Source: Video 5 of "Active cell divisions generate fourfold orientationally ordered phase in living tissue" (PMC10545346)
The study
The authors film whole living embryos by multiview light-sheet microscopy about three days after egg lay, segment and track nuclei, and measure how cells of the trunk ectoderm, a single-layered sheet, are arranged in rows and how the tissue grows.

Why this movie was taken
It follows edge defects, places where a row of cells ends inside the tissue. The transgenic embryo carries a fluorescent nuclear marker (grey), with no experimental treatment described. The curved surface is flattened by a map that preserves angles but distorts areas. Cyan lines trace cell rows and stop at the region's boundary or at a left or right defect. Black outlines are probably Voronoi polygons standing in for cells, and tints probably mark parasegments. Red, magenta and yellow dots probably mark kinds of defect, but no colour key is given. One frame every 5 min; the clock gives hours after egg lay, 72:30 to 91:55. Scale bar 50 µm.

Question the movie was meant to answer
Where and when do row defects appear, what happens to them over time, and what are nearby cells doing?

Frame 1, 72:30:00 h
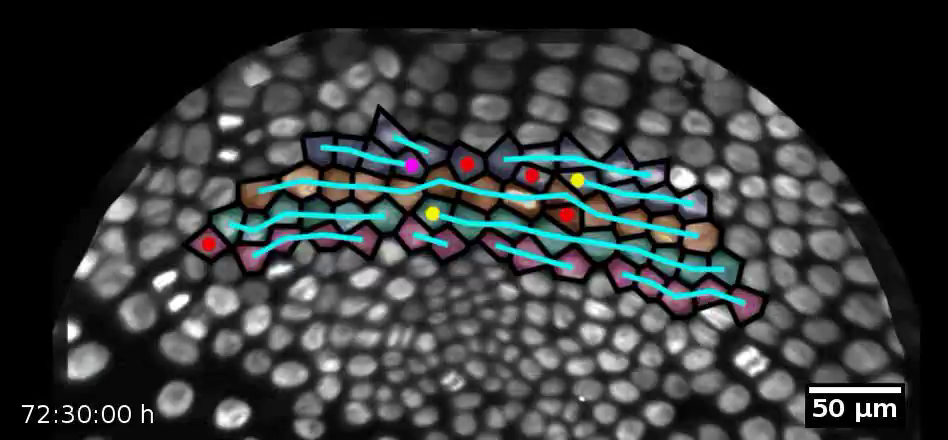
The *Parhyale* trunk ectoderm is a one-cell-thick sheet that builds body segments from a cellular grid. In earlier lineage work, ectodermal cells lined up into transverse rows, added progressively toward the posterior, each founding one parasegment. Each row then went through two rounds of division along the head-tail axis, both spreading from the midline outward, to make four rows (PMC5929908). Order therefore depends on division timing and orientation as well as on cells shifting position. The nuclear marker reports positions and mitoses, while membranes are unseen, so the outlines are only inferred cell shapes. The movie asks whether row ends inside the sheet persist, move or disappear as cells divide.

At 72:30 the tracked ectoderm already forms four bands, probably one per parasegment. The first, beside the neatly gridded and probably anterior side, already has two rows on one flank. The second runs unbroken, the third is interrupted, and the fourth, beside the crowded and probably posterior side, is fragmented. Three marked cells sit at internal row ends; four have no traced row partner. One second-band cell near the middle has bright chromatin flattened along the row, predicting a division across it. Paired chromatin near the flanks suggests anaphases around the patch as well.

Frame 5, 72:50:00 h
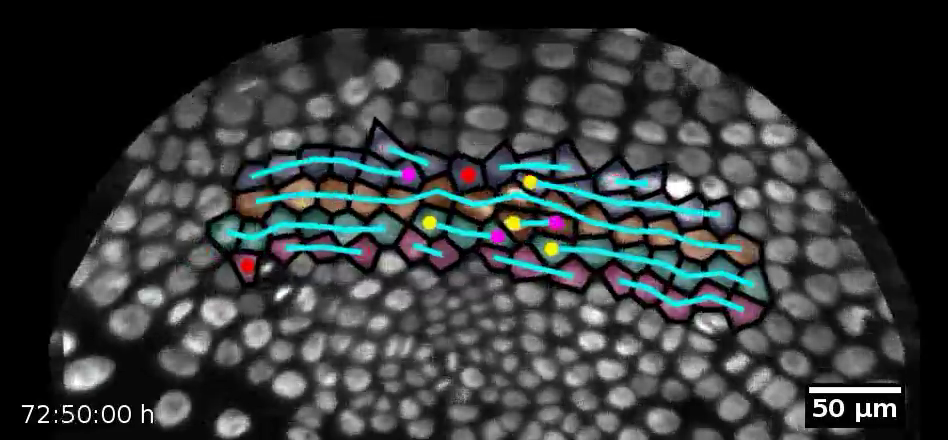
The trunk sheet begins to double its second band, and that division creates most of the new row ends, which rise from three to seven. The cell near the middle whose chromatin lay flattened along the row stays condensed until 72:40. At 72:45 two cells stacked across the row stand in its place. One keeps its place in the unbroken long row. The other pairs with the neighbouring cell that had been isolated, in a two-cell row wedged beside the third band, so that neighbour was probably a daughter of an earlier division. The wedge splits the third band's long row at the same moment, without any third-band mitosis there, so crowding by the newborn cell probably tips that row's ambiguous links. A row end can thus mark either a division or its pressure on the next band.

The outer row's end flickers between frames, and links at the flanks change as cells enter or leave the tracked set. Around the patch, the earlier flank anaphases have moved apart and are dimming, consistent with telophase decondensation, and other cells on the crowded side are still in mitosis.

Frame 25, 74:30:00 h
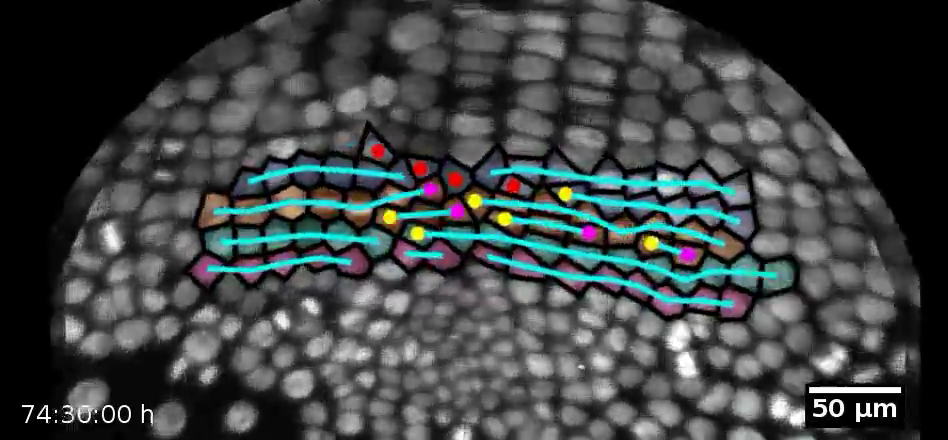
The second band keeps doubling in the middle of the patch, one cell at a time, and its internal row ends follow these divisions. The next cell outward on one flank condenses its chromatin along the row from 73:00; by 73:15 two stacked cells replace it and the short row's end steps outward. On the other side of the middle a new cell lies beneath the row by 73:20, and the band's once unbroken row is interrupted. Progress is not strictly cell by cell: by 73:40 a more lateral cell has divided ahead of its medial neighbour, leaving one daughter unpartnered, and when that neighbour divides by about 73:50 the two daughters link into a two-cell row. Row ends number as few as two at 73:10 and as many as thirteen at 73:55, then ten at 74:30. The third-band split of 72:45 rejoins and splits again, so some of this swing is flicker between ambiguous neighbours.

Surrounding cells divide too. Beyond one flank, cells go from metaphase to anaphase and separate chromatids largely along the rows. On the gridded side, chromatin plates around 73:55 lie parallel to the rows, predicting divisions across them.

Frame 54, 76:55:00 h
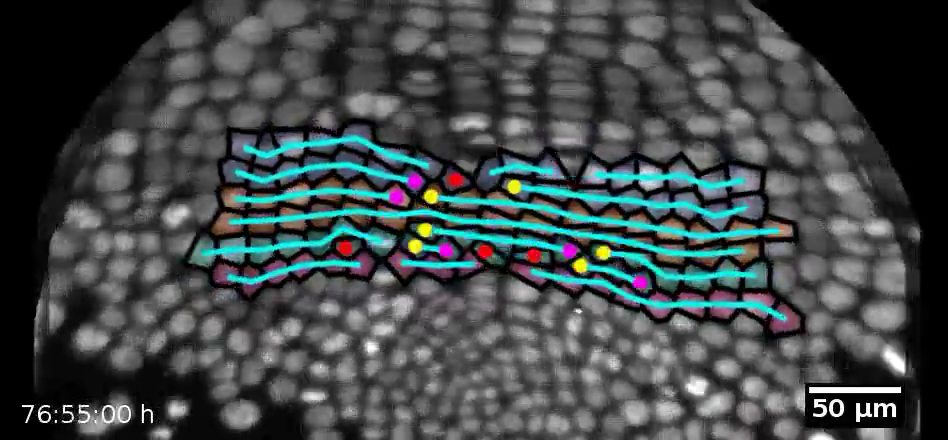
The sheet finishes doubling its second band by oriented division and starts on the third. Paired daughter rows of the second band extend outward until the single cells at both patch edges are replaced. On one flank, the edge cell brightens at 75:45 and is two stacked cells by 75:55. On the other, the last undivided cell condenses from 75:55 and by 76:15 is two cells stacked across the row, so the row end beside it disappears. The cell lateral to it, outside the patch, had already separated chromatids across the row at 75:20, so progress outward is not strictly cell by cell. These defects mark boundaries between divided and undivided cells.

The third band starts near the midline: a cell there flattens its chromatin along the row at 75:25 and stacked cells and two isolated marks appear by 75:45. Its neighbour flattens by 76:05 and has divided by 76:20, leaving both daughters unpartnered. The first band gains a second row on one flank only because nuclei already lying there join the tracked set, so its first round was probably complete before filming. A knot of defects persists near the midline, and the outermost band stays single and interrupted.

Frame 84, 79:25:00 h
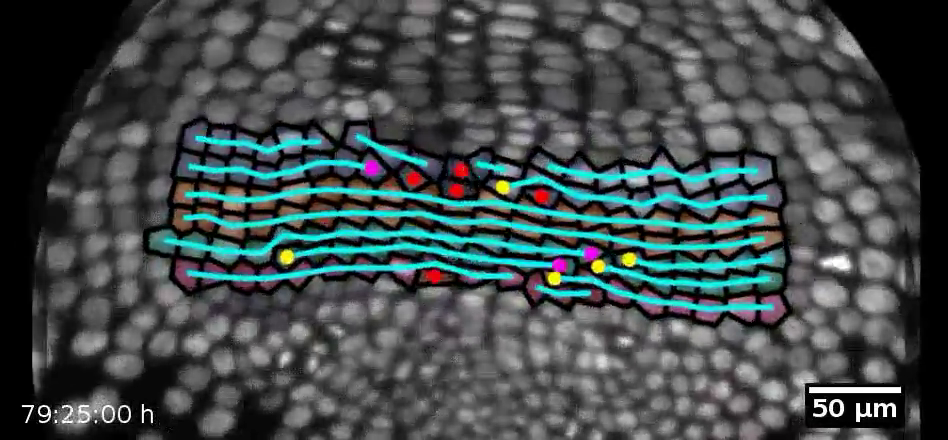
Division is sweeping outward from the midline through the third band, and row defects travel with its front. The band was mostly single at 76:55. Briefly unpartnered cells crowd its centre around 77:20-77:45, then pair into two rows. On one flank doubling reaches the patch edge by about 78:15, and at 78:35 a cell just beyond it is in anaphase, separating chromatids across the rows. At 79:25 a more lateral cell has condensed chromatin aligned with the rows, suggesting the wave continues. On the other flank the row end moves outward by about 30 µm, leaving only the outermost cells single. That is probably successive cell division rather than one cell migrating.

The fourth band takes its first step: near the midline a cell condenses its chromatin from 77:50 to 78:00, and at 78:05 two stacked cells replace it, one of them unpartnered. Short rows and isolated cells then gather there among the third band's ends, though most of the fourth band is still single. The second band's midline break heals by 77:20, leaving two long rows. In the first band, mismatched ends persist near the midline and isolated cells are added. The bands double in sequence, head to tail, as known from lineage work (PMC5929908).

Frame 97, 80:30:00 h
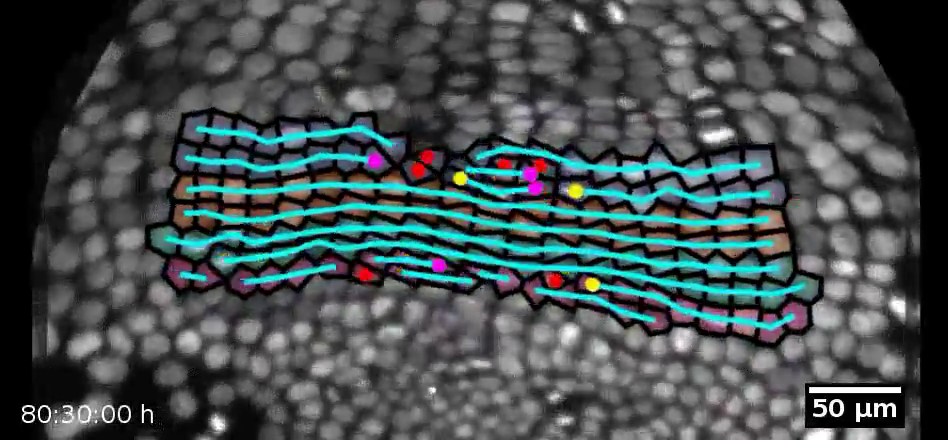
The division wave nearly finishes the third band and enters the fourth. By 80:00 both third-band rows run unbroken past the midline, so most of its mismatched ends with the fourth are gone. Beyond one flank, neighbouring cells divide in sequence outward: one has separated chromatids across the rows by 79:40, the next by 79:50. On the other flank, a third-band cell condenses its chromatin along the row from 80:00 and by 80:25 is two stacked cells, so the second row lengthens by one cell. Its lateral neighbour is already brightening at 80:30. The defect mark there vanishes at 80:30 partly because a fourth-band cell has left the tracked set, exposing the edge.

The fourth band, largely single at 79:25, gains paired rows near its middle, and one extra row lengthens toward a flank between 80:10 and 80:20. The first band's knot grows from six marked cells to about nine. There, beside the midline, a bright cell of its outer row at 80:10 is followed at 80:15 by an extra cell layer, a third short row between two rows that both remain. That is what a second division round starting in this band would produce, while cells just anterior are also in mitosis.

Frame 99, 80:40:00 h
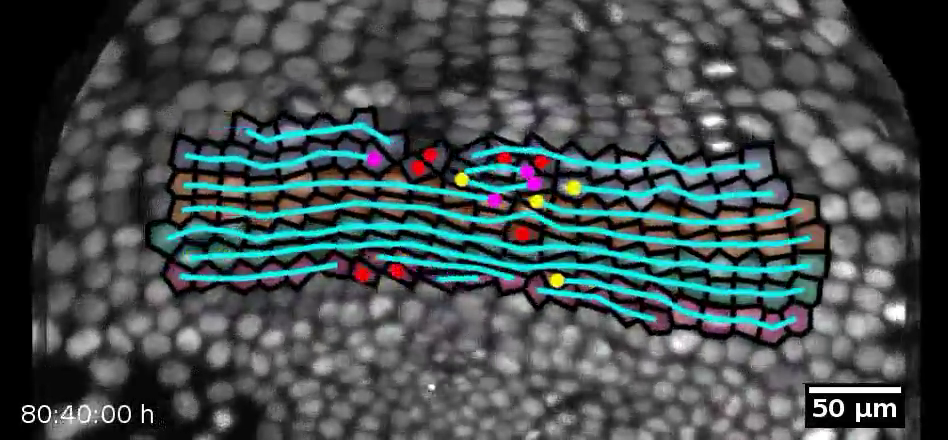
The division wave reaches one more third-band cell at the flank where a neighbour had been brightening, so that defect marks a moving front. By 80:35 the large lateral cell that had been single is replaced by two cells stacked across the row, and the second row extends one cell outward. The fourth-band cell beneath is tracked again, joining its two row fragments. The row end's mark appears at 80:35 and goes by 80:40, probably because that cell now counts as patch edge.

Nearer the midline, the already doubled second band probably begins its second round. Its first row breaks beside the first-band knot at 80:35. At 80:40 a single cell of its other row is replaced by two stacked cells, one carrying the row and the other unpartnered beneath it, so the band is three cells deep there instead of two. The condensed stage is hidden under the traced row, but an added cell fits division better than neighbours changing partners. In the fourth band, a formerly isolated cell joins an extra row, moving its end one cell inward.

On the gridded side, a chromatin plate brightens parallel to the rows, predicting another division across them.

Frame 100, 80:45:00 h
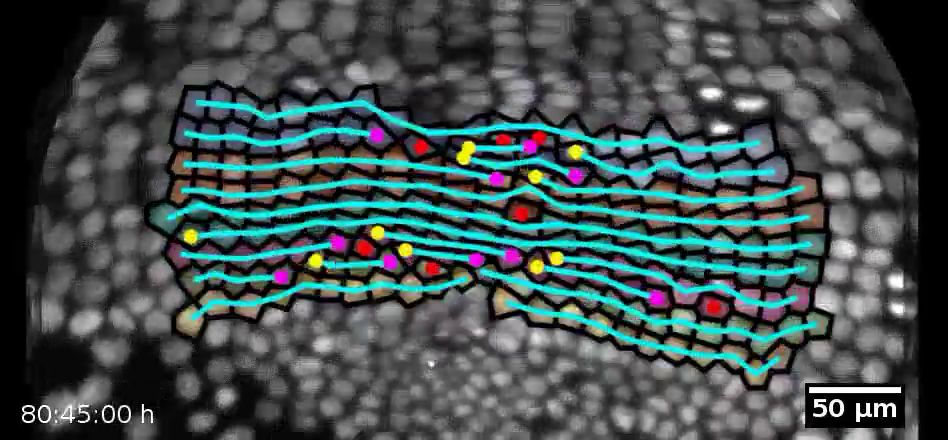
The sheet's main real event is a fourth-band cell on one flank dividing ahead of its neighbours. Its chromatin lay flattened along the row at 80:40. Now two cells are stacked across the row, one carrying the row and the other unpartnered, so an unsynchronised division has directly created a defect.

Most of the rise in marked cells, from 15 to 27, has a different cause: two further bands, both mostly single, have entered the tracked set. Fourth-band cells that were patch edge are now interior, so row ends such as the one medial to this division count as defects although they existed before. In the first band, added cells complete the outer row across the midline, but its knot persists.

Just beyond the first band, sister chromatin masses move apart across the rows, probably late anaphase. The adjacent lateral cell brightens into a plate parallel to the rows, predicting the same orientation and another outward step.

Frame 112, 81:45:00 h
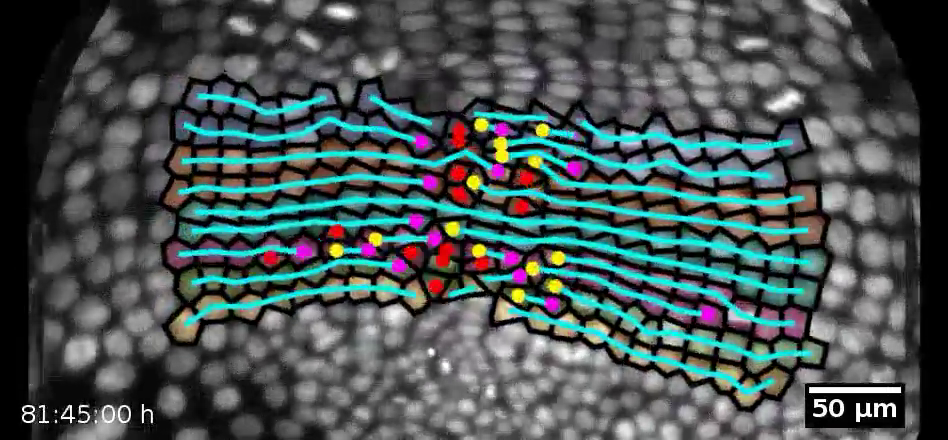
The sheet now carries two division fronts. The clearer first-round front moves outward through the fourth band on the flank where one cell divided early. By 81:25 its medial neighbour has been replaced by a stacked pair, so the unpartnered daughter joins the extra row and becomes its end. At 81:45 the next lateral cell has bright chromatin flattened along the row, predicting another division across it. The defect thus advances by division, with the early divider temporarily stranded ahead.

Near the midline, new unpartnered cells and short rows in the fifth band probably mark the start of its doubling.

The already doubled second band gains further isolated cells there from 80:50, and its posterior row is broken for much of the interval. Because the added cells lie beside the cell that appeared at 80:40 and stay, they probably belong to the same second round, although the overlay hides most of the chromatin there. Marked cells rise from 27 to about 40, mostly centrally.

Beyond the first band, the earlier bright figures fade by 81:05, and a more lateral cell is condensed at 81:45.

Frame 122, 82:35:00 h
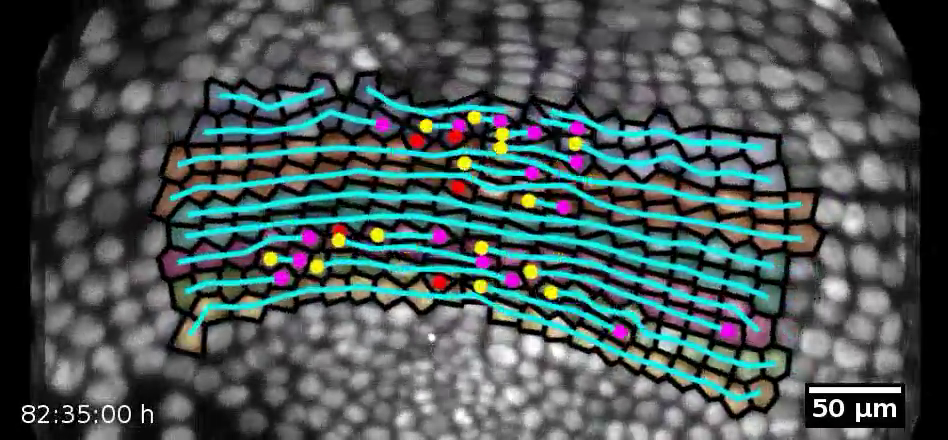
The first-round division wave finishes much of the fourth band and moves into the fifth. On one flank the cell with flattened chromatin divides across the row by 81:55, as predicted, carrying the row end one cell outward. That end then stays put until 82:35, so the front advances in bursts as individual cells divide. On the other flank, a formerly isolated cell is incorporated into a short extra row, leaving several disconnected fragments; probably neighbours divided out of order. In the fifth band, the extra row's end shifts outward twice, by 81:55 and after 82:25, probably through successive divisions.

In the already doubled second band, two isolated cells near the midline that had persisted for tens of minutes become parts of short extra rows from 82:25, while both long rows span the midline. Second-round daughters are thus being assembled into new rows there, most likely as their neighbours divide and supply partners. Isolated cells fall from about 13 to 5, consistent with daughters gaining partners as neighbours divide. Beyond the first band, bright mitotic figures fade by 82:20.

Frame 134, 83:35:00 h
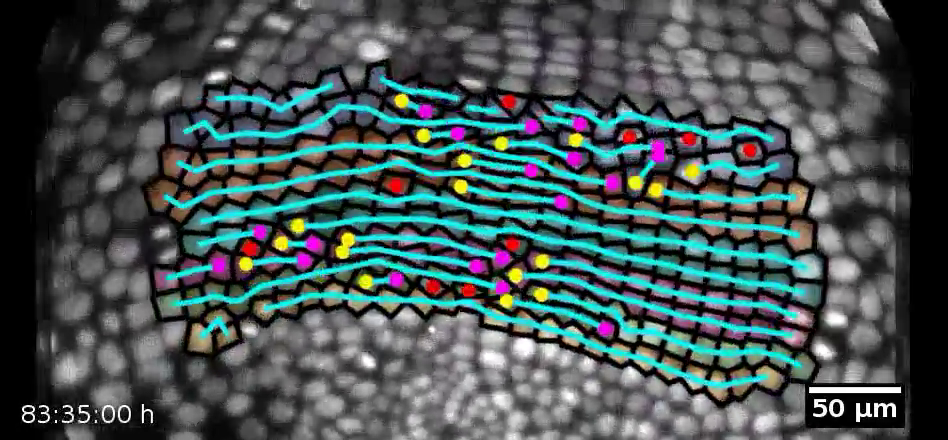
The sheet now visibly runs two division rounds at once. The first-round wave finishes the fourth band on one flank. The lateral cell beside the long-stalled row end condenses its chromatin along the row from about 82:50, and the defect steps one cell outward by 83:05. Two cells beyond form plates parallel to the rows at 83:25. By 83:35 each has separated its chromatids across the rows. The fourth band is thus doubled to the patch edge there, and its internal row end is gone.

On the same flank, the already doubled first band divides again. Near the edge a cell of its outer row carries condensed chromatin flattened along the row; at 83:20 two stacked cells replace it, one keeping the row and the other unpartnered between the band's two rows. By 83:35 several such isolated cells and short rows are strung there, daughters whose neighbours have not yet divided. This shows the second round at single-cell level on a flank, after its start near the midline in the first and second bands.

On the opposite flank, a fourth-band gap closes by 83:15, but more lateral fragments persist. The fifth-band row end barely moves, so its front has paused.

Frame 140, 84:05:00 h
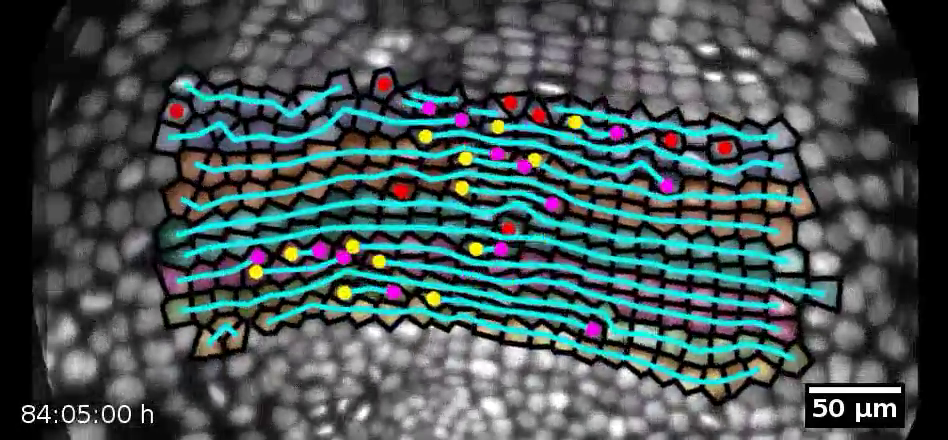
The sheet absorbs many stranded daughters into rows while the first band's second division round continues; marked cells fall from about 47 to 34. In its inner row, a row-end cell with bright, condensed chromatin is replaced by 83:50 by two cells stacked across the row. One carries the row to the patch edge and the other ends a separate row, so this division moves the defect. Unpartnered cells strung between the first band's rows partly link by 84:05, probably as a new row assembles. On the opposite flank, a condensed cell just outside the first band's edge from 83:50 has separated its chromatin by 84:00; at 84:05 both daughters are tracked, one isolated.

Beyond that band, the more lateral of two adjacent metaphase cells enters anaphase by 83:55, about 5-10 minutes before its medial neighbour, so progress is only broadly outward.

In the fifth band, two isolated cells are incorporated as the extra row lengthens through the middle; its lateral end stays paused. The fourth band's lateral fragments begin joining. In the third band near the midline, one cell is replaced by two stacked cells at 84:00, one of them unpartnered, so its second round has probably begun too.

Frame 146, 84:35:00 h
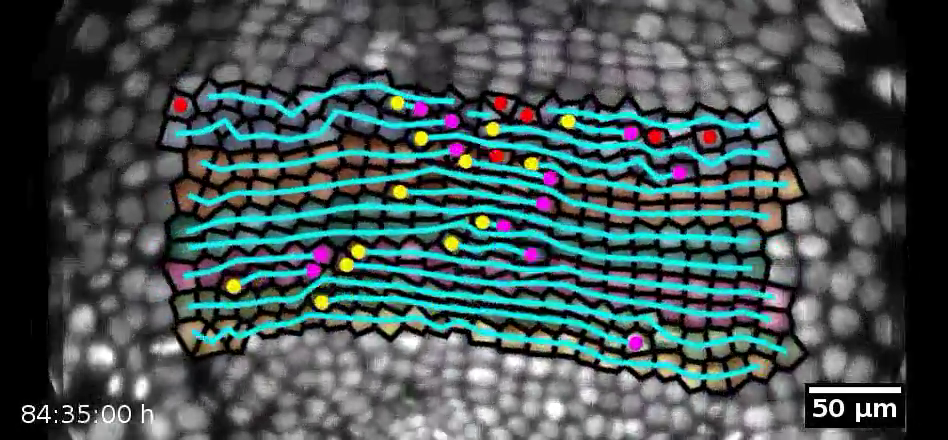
The sheet keeps doubling its rows, and second-round daughters are now being assembled into short rows in several bands. In the first band's inner row, one cell condenses its chromatin along the row until 84:15; by 84:20 stacked daughters replace it and the row end steps one cell outward. Just beyond this band, a more lateral cell forms a plate parallel to the rows at 84:15 and separates its chromatids across them by 84:30, continuing the outward sequence.

The third band's isolated daughter gains a partner at 84:10 and stays paired, while another short row nearby lengthens. Both are wedged between long rows, as expected if neighbouring cells are following it into the second round. In the second band, an isolated cell joins an extra row at 84:15, moving its end outward.

First-round doubling also resumes: the fifth band's paused end jumps about two cells at 84:20, and on the opposite flank its fragments join by 84:30. The fourth band's fragments consolidate there, but mismatched ends remain.

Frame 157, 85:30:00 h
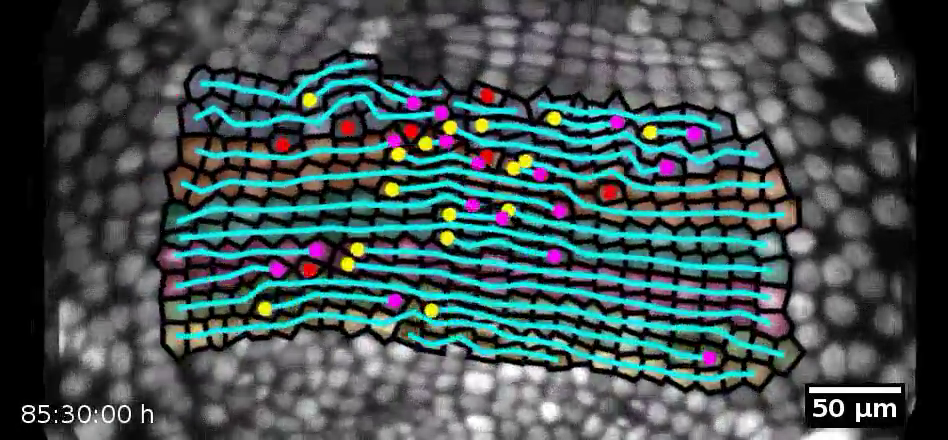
The first-round division wave finishes the fourth band's last undivided edge cell and starts on the sixth. On the lagging flank, that edge cell is still single at 85:20. By 85:30 two cells are stacked across the row in its place, so the row end beside it disappears. Fragments farther in still fail to join, so that mismatch outlasts the local doubling. Just beyond the third band, a cell holds a metaphase plate parallel to the rows from 84:45 to 85:00 and has separated its chromatids across them by 85:10.

In the fifth band, both row ends step outward by roughly 30-40 µm, in bursts, probably through successive divisions. Sixth-band cells near the midline are briefly unpartnered, then join a short extra row by 85:30.

Second-round assembly probably continues: two isolated first-band cells join an extra row by 84:55, and a third-band short row lengthens. New isolated cells appear in or beside the second band, without resolved mitosis. Marked cells rise from about 31 to 41.

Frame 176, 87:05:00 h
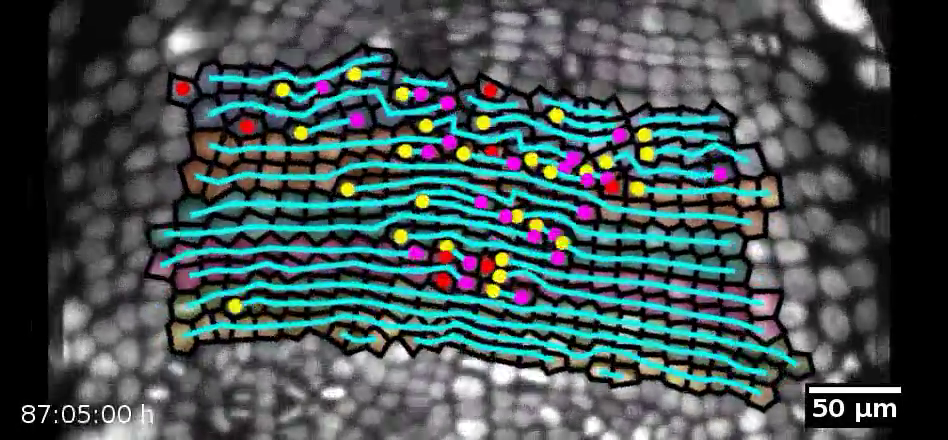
The sheet completes much of its first division round while second-round disorder spreads from near the midline, raising marked cells from about 41 to nearly 60. The fourth band's lagging fragments join by 86:35, so that mismatch was delayed assembly rather than a permanent fault. At its edge there, a still-single outer cell is tracked from 85:45 and makes a new row end; it is in anaphase across the rows by about 86:15, and the doubled rows then include it. The fifth band now spans the midline as two rows. On one flank its row end advances about one cell by 86:20 and reaches the patch edge by 87:05; on the other it still trails. Sixth-band doubling extends outward, leaving a detached short row, probably from out-of-order divisions.

The already doubled fourth band starts its second round near the midline. A cell there has bright chromatin flattened along the row at 85:30-85:35; at 85:40 two stacked cells replace it, one unpartnered, and a knot of isolated cells and short rows then grows around it and persists. Isolated cells along the first band's posterior edge form a short row by 86:20, and the extra row beside the second band jumps outward around 86:35.

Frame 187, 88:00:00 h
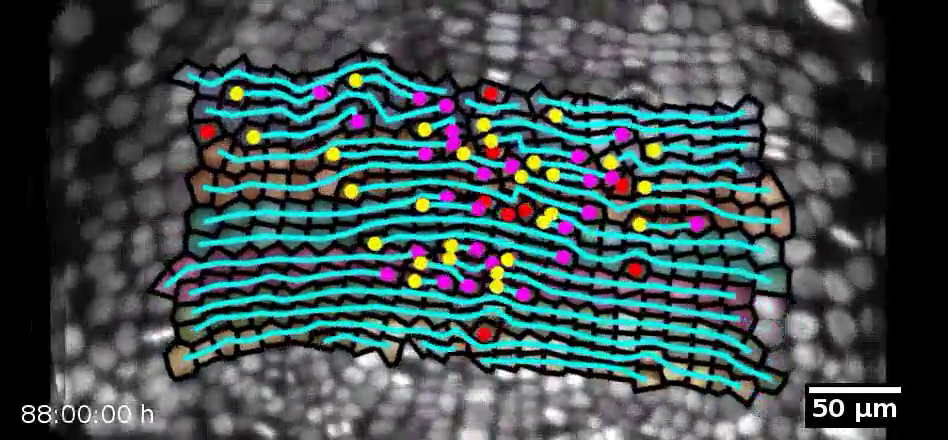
The fifth band completes its first doubling on the lagging flank, while second-round rows spread outward from the midline in older bands. In the fifth band, a daughter stranded near the patch edge at 87:15 joins the extra row by 87:25, probably because its medial neighbour divided slightly later. The row end stops one cell inside the edge, then vanishes only because the outermost cell leaves the tracked set. That cell later brightens, and its chromatin is a plate along the row at 88:00, predicting the next outward division.

The first band's second round reaches the patch edge. On one flank its edge cells hold plates along the rows from 87:25; by 87:45 daughters are stacked across the rows in their place, and the row ends there reach the edge. The cell just beyond forms its own plate from 87:50 and separates its chromatids across the rows by 88:00, so the wave carries on outward. The fourth band's isolated cells link into short rows, as stranded daughters would. New isolated cells appear in the third band, and one near the second-third boundary gains partners, so marked cells stay near 60.

